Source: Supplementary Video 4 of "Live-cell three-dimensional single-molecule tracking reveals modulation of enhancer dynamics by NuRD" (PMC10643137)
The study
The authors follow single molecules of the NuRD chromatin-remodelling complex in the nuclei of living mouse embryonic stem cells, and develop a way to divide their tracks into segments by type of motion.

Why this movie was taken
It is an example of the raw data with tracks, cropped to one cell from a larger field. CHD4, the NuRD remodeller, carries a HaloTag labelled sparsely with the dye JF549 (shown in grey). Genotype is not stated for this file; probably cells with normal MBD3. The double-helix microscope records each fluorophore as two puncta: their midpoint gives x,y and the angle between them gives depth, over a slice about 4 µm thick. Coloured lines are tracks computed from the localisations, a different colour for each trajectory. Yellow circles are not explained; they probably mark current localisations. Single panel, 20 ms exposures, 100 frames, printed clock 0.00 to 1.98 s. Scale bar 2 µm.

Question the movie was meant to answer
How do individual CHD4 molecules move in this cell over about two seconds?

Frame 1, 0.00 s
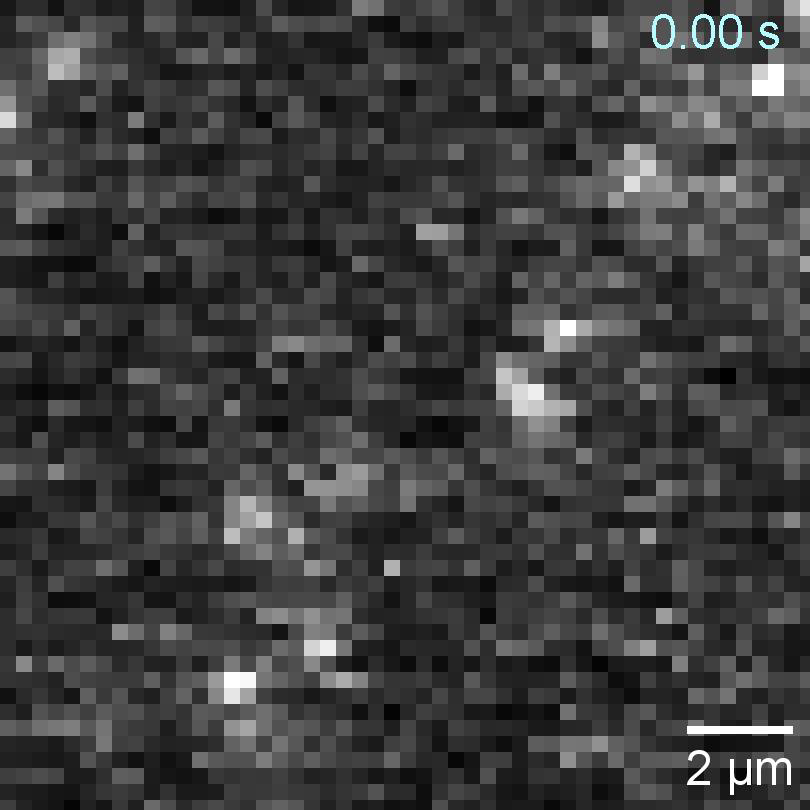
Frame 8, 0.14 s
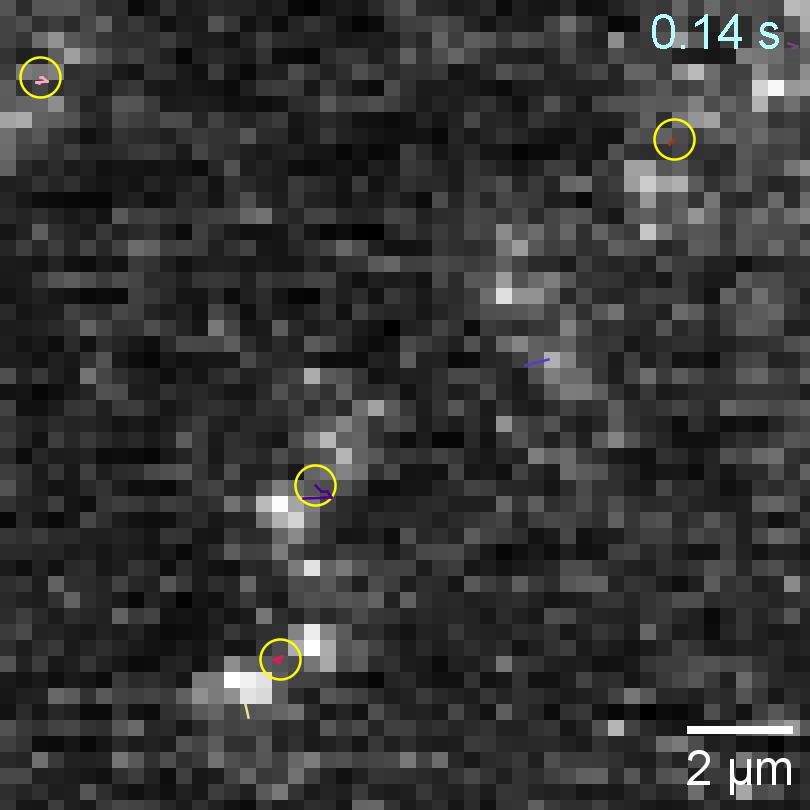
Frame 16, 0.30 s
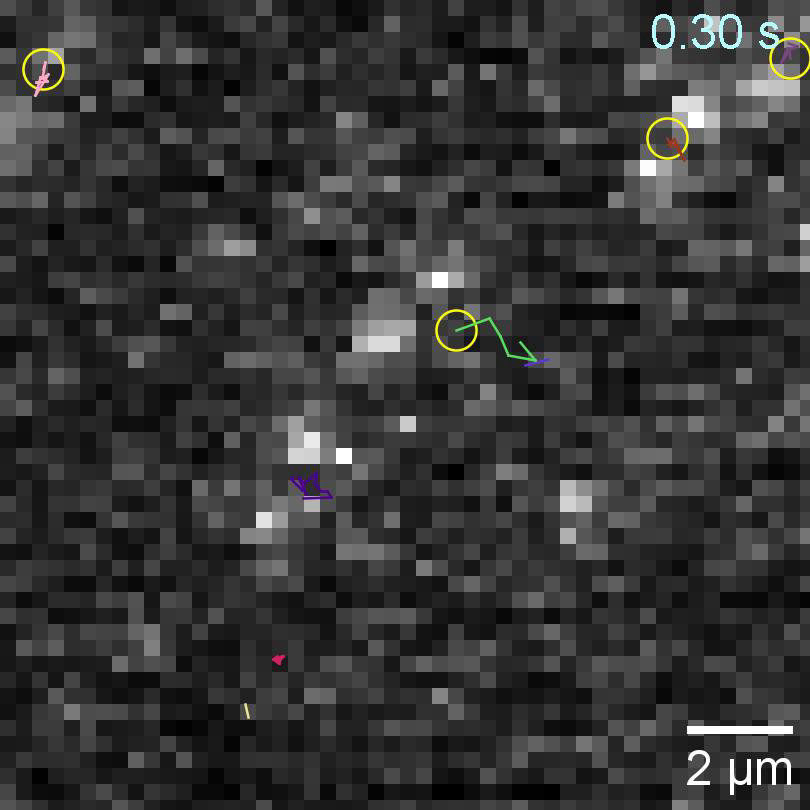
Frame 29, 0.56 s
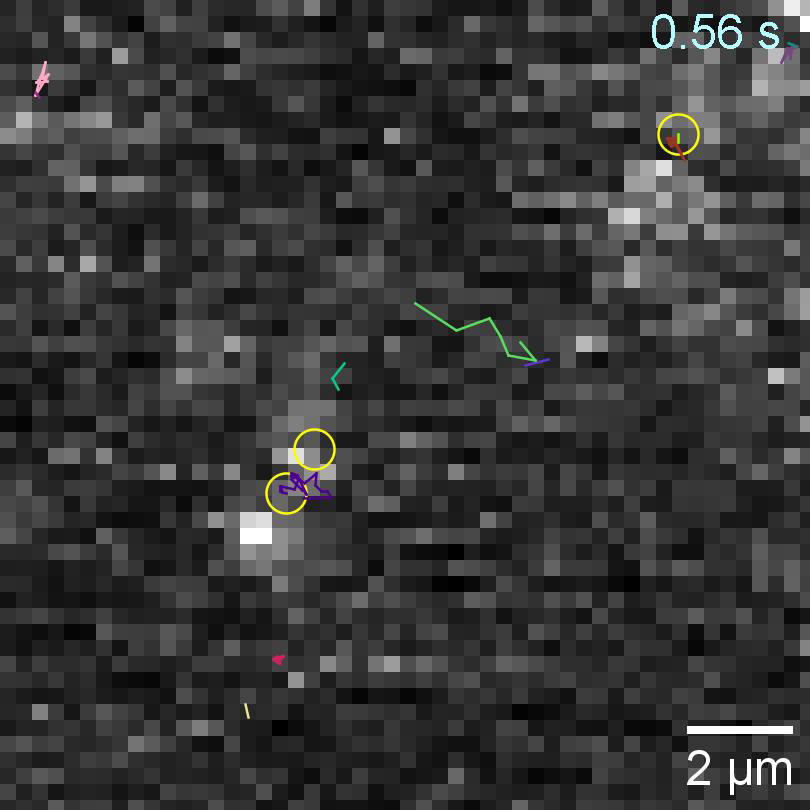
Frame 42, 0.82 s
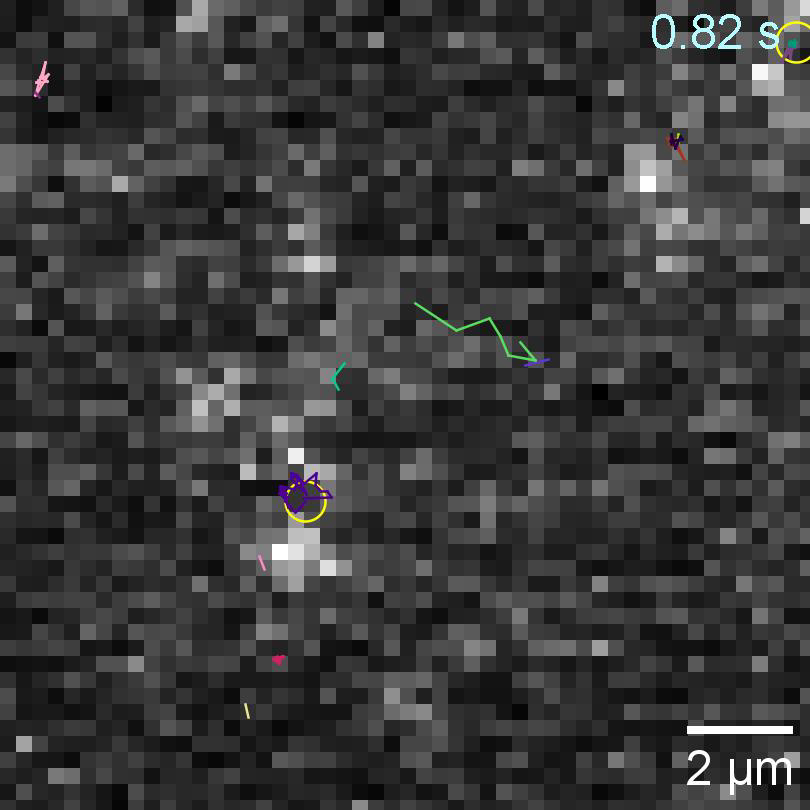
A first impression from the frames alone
Roaming CHD4 appears to change depth while it lingers laterally, so it may already have been free before its run. Seen: the right-of-centre lobe pair leans one way in frame 1 (lower-left to upper-right) and the opposite way at 0.10-0.22 s. It is back near the first tilt by 0.28-0.30 s, as the long lateral steps proceed. Established: in a double-helix image the pair's angle encodes depth. Inference: CHD4 was probably moving axially during the 0.2 s when its x,y position stayed within about 1 µm. This weakens the idea of a loose hold on chromatin followed by release; it may have been diffusing throughout, mainly along the unseen axis at first. The notes used only x,y for this molecule. Cheaper alternatives: the frame 1 pair is a different molecule, or motion blur within 20 ms distorts the lobes.

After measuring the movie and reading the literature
CHD4 molecule was probably free before its run
One CHD4 molecule that seemed to linger before moving off was already taking large steps sideways and probably in depth, so this single event is poor evidence of release from chromatin.

This report concerns one molecule in one movie. The test it most needs, a calibrated depth for each frame, cannot be run: the files I had contain no calibration for this movie. Depth in micrometres is therefore inferred from the paper's Fig. 1b (about 26 nm per degree) and tested over 18-26.

The first reader's observation holds. The lobes of the right-of-centre CHD4 molecule rotate from 62 degrees in frame 1 to 128 at 0.12 s, waver between 87 and 123, then swing back through 64 at 0.28 s to 24 at 0.32 s. A second estimator agrees except in frame 3. Synthetic molecules give errors of 3-6 degrees.

The interpretation is half right. The molecule was probably free before its run, because its lateral steps were already 0.53 um rms per 20 ms, against 0.55 afterwards. It was not moving mainly in depth: depth carries about a quarter of the squared displacement before 0.20 s. Its lingering partly reflects tracker dropout in frames 3-9. Simulated molecules at the paper's bound-state diffusion of 0.43 um2/s never gave the lowest pre-run estimate of 1.2.

Several measurements weaken this. With 10 and 6 steps, a true two-fold change would be detected only 30% of the time, and a five-fold change 82%. Frames 3-7 are quieter, at 1.06 um2/s. My first control, 0.11 um2/s, was nine clean frames of one neighbour; keeping every frame, two confined neighbours give 0.61 and 0.86, and one of them also rotates by nearly 50 degrees. So rotation alone does not identify a free molecule. Displacement grows faster in the later part (p 0.04 in 3D, 0.10 in xy), although that split was chosen after the fact. Jumps near frames 2-3 and 7-8 leave some chance of a second fluorophore. The paper finds both states in 51.5% of CHD4 trajectories, so a switch would not be unusual.

The same sequence appeared in 0 of 3 other movies, in a search that favours slow molecules. The coloured overlay lags the image by one frame in 4 of 4 movies.

The source paper already measures CHD4 in three dimensions and reports a free population. Carr et al. did so in 2017 with the same protein, dye and method. What remains is a caution: seen in x and y alone, this event should not be cited as release from chromatin. Whether the molecule bound anything, and why it later ran, is untested.

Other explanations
1. Loosely held or bound, then released: about 8%. For: stayed within 1 um for 0.2 s; D 1.06 in frames 3-7; confined neighbours also show inflated D when no frame is dropped; switching is common. Against: pre-run D 1.2-3.3 under all assumptions tried.
2. Free but caged in a pocket of about 1 um, then escaping: about 8%. For: xy MSD plateaus near 0.5 um2 before, and grows to 5.6 um2 at lag 5 after. Against: one molecule, post hoc split, p 0.04-0.10.
3. Two fluorophores joined by my fits: about 8%. For: 0.9-1.0 um jumps at frames 2-3 and 7-8, low signal (R2 0.32-0.47), and the tracker did not link them. Against: angle is continuous across both; dropping the jumps leaves D at 1.2 or more.
4. Motion blur or fit outliers create the angle change: about 2%. For: up to 5% gross outliers when dim. Against: blur at D 1-3 adds no meaningful angle error; the drift is smooth.
5. Angle wrap at the end of the depth range: about 2%. Tracker-accepted angles lie at about 0-150 degrees with a gap above; this molecule spans 8-128.

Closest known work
Nearest: PMC5390298 (Carr et al. 2017, opened in passages): DHPSF tracking of CHD4-HaloTag-JF549 in mouse ES cells over about 4 um, bound and unbound states, unbound D 0.60 um2/s in wild type; an x-y projection underestimated D for a membrane receptor. Same protein, dye and method; it reports populations.
PMC10643137 (source, opened): same population in 3D; does not discuss this molecule.
PMC10575952 (opened in passages): p53 alternates fast diffusion with compact sampling and transient trapping at 100-300 nm; different protein and a smaller scale than the pocket considered here.
PMC5809147 (Spot-On, abstract opening only): corrects for molecules moving out of focus.
Left as new: only the description of this one molecule, which is no new biology.

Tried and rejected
Step-size change at 0.20 s: not detected, but low power. Directed axial run in frames 12-18: six steps of one sign occur by chance with p 0.20. MSD change: p 0.04 in 3D and 0.10 in xy, post hoc. Depth change as proof of freedom: rejected, because one confined neighbour also rotates from 32 to 80 degrees. Repeat in other movies: 0 of 3, correlations not significant there. Scale: the movie bar gives 0.303 um/pixel, Extended Data Fig. 2 suggests about 0.27; both carried through.

